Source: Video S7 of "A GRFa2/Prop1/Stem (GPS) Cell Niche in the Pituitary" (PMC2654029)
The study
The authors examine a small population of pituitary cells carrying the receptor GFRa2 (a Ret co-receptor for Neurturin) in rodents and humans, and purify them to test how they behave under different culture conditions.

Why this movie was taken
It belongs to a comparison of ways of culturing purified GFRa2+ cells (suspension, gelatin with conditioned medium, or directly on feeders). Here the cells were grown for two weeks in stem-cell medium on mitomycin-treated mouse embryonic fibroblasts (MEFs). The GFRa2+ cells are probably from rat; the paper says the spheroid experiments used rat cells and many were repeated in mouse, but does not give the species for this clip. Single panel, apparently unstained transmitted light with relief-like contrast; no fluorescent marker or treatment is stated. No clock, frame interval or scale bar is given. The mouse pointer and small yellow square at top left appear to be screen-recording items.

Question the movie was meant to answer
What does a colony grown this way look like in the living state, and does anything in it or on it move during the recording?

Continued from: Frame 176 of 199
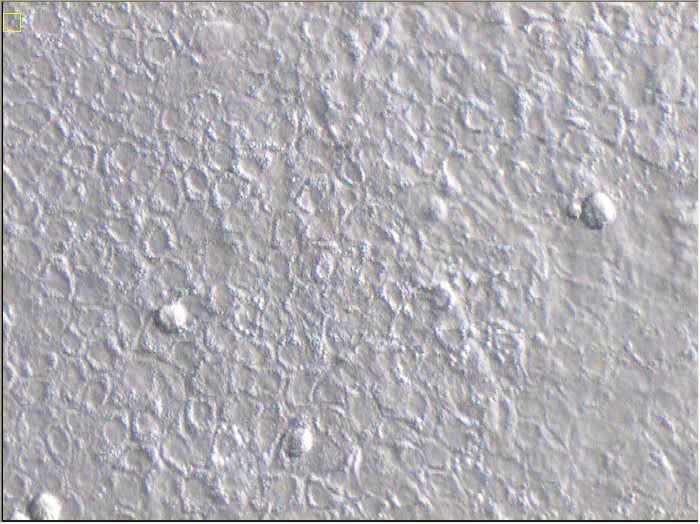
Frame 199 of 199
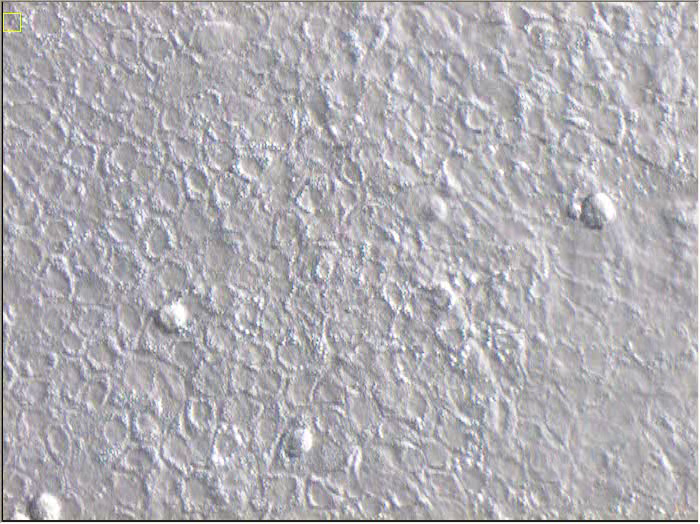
The colony ends the recording as an attached, epithelium-like sheet with six or seven cell-sized patches still in rapid motion. The other cells keep their neighbours, and the granules and raised spheres keep their places. The lumpy sphere beside the straight line only flickers in outline, so neither blebbing nor turning is shown, and the soft-edged body beyond the companion sphere stays where it was.

Over the whole clip, cells grown on feeders form a flat layer in which a small minority, probably carrying beating cilia, stay active in fixed positions from start to finish. Their scatter fits an epithelium where ciliated and non-ciliated cells are mixed, as in the lining of the rat pituitary cleft [PMC10218750]. The sheet shows no contraction and no sustained transport. Cilia are inferred from the fast, local, sustained motion rather than resolved. A stain for acetylated tubulin on the same cells would test the inference, and could also reveal short, sparse or non-motile cilia on cells that look still.

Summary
After two weeks on mitomycin-blocked feeders, the GFRa2+ pituitary cells form a broad, flat, attached colony that looks epithelial. Feeders cannot divide but probably supply matrix and factors, so the colony's growth should come mainly from the pituitary cells. Granules ring smooth centres, probably nuclei, and the packed region grades into flatter cells that may include feeder fibroblasts.

From frame 1 to frame 199, six or seven patches, each about one cell wide, shimmer continuously in fixed places, probably because cilia beat on those cells. They lie on smooth cells beside a forked ridge, in the granular region, on and near the fainter sphere, and alone beyond the streaked cells. The other cells keep their neighbours, and none visibly divides, leaves or contracts. Raised spheres keep their positions. The whole sheet softens from about frame 123, probably a focus change, but the patches stay active through it.

Real duration is unknown. If the clip is live, as the pointer suggests, it is too short to judge growth or migration.

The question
The movie answers both parts. The living form is a flat, nearly continuous, epithelium-like sheet with a few raised spheres, rather than a free spheroid or dome (frames 1, 49 and 91 show it best).

Something on it does move. The active patches typically change about three to ten times as much between frames as the rest of the sheet, from start to finish, whereas bright, sharply contoured spheres without a patch do not. The motion is too fast for the recording to follow, so no beat frequency or direction can be given. Beating cilia are the likeliest cause, since the rat pituitary cleft is lined partly by multiciliated cells [PMC10218750] and companion movies of this study are described as showing ciliated spheroids. Single cilia are not resolved, and particles jittering in swollen cells remain possible. No contraction of the sheet or transport of spheres is seen.

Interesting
1. Activity is confined to a few scattered cells among probably a couple of hundred. A minority of GFRa2+ cells may keep or regain a ciliated state on feeders. Confidence is high for the local motion and moderate for cilia. High-speed imaging, acetylated tubulin with GFRa2 staining, and added beads to reveal flow would test it.

2. Granules surround the smooth centres of most packed cells. They look too large for typical hormone granules, so they may be lipid droplets or lysosomes, perhaps reflecting culture stress or metabolic state. Confidence is moderate for the pattern and low for identity, as there is no scale. Lipid, lysosome, hormone and DNA stains would test this.

3. The densely granular cells grade into flatter, smoother ones, some streaked, and no active patch was found in the smoother area beside the companion sphere. These could be spreading or differentiating pituitary cells, or feeders. Confidence is moderate that the regions differ and low on why. E-cadherin, GFRa2 and a fibroblast marker, or labelled feeders, would separate them.

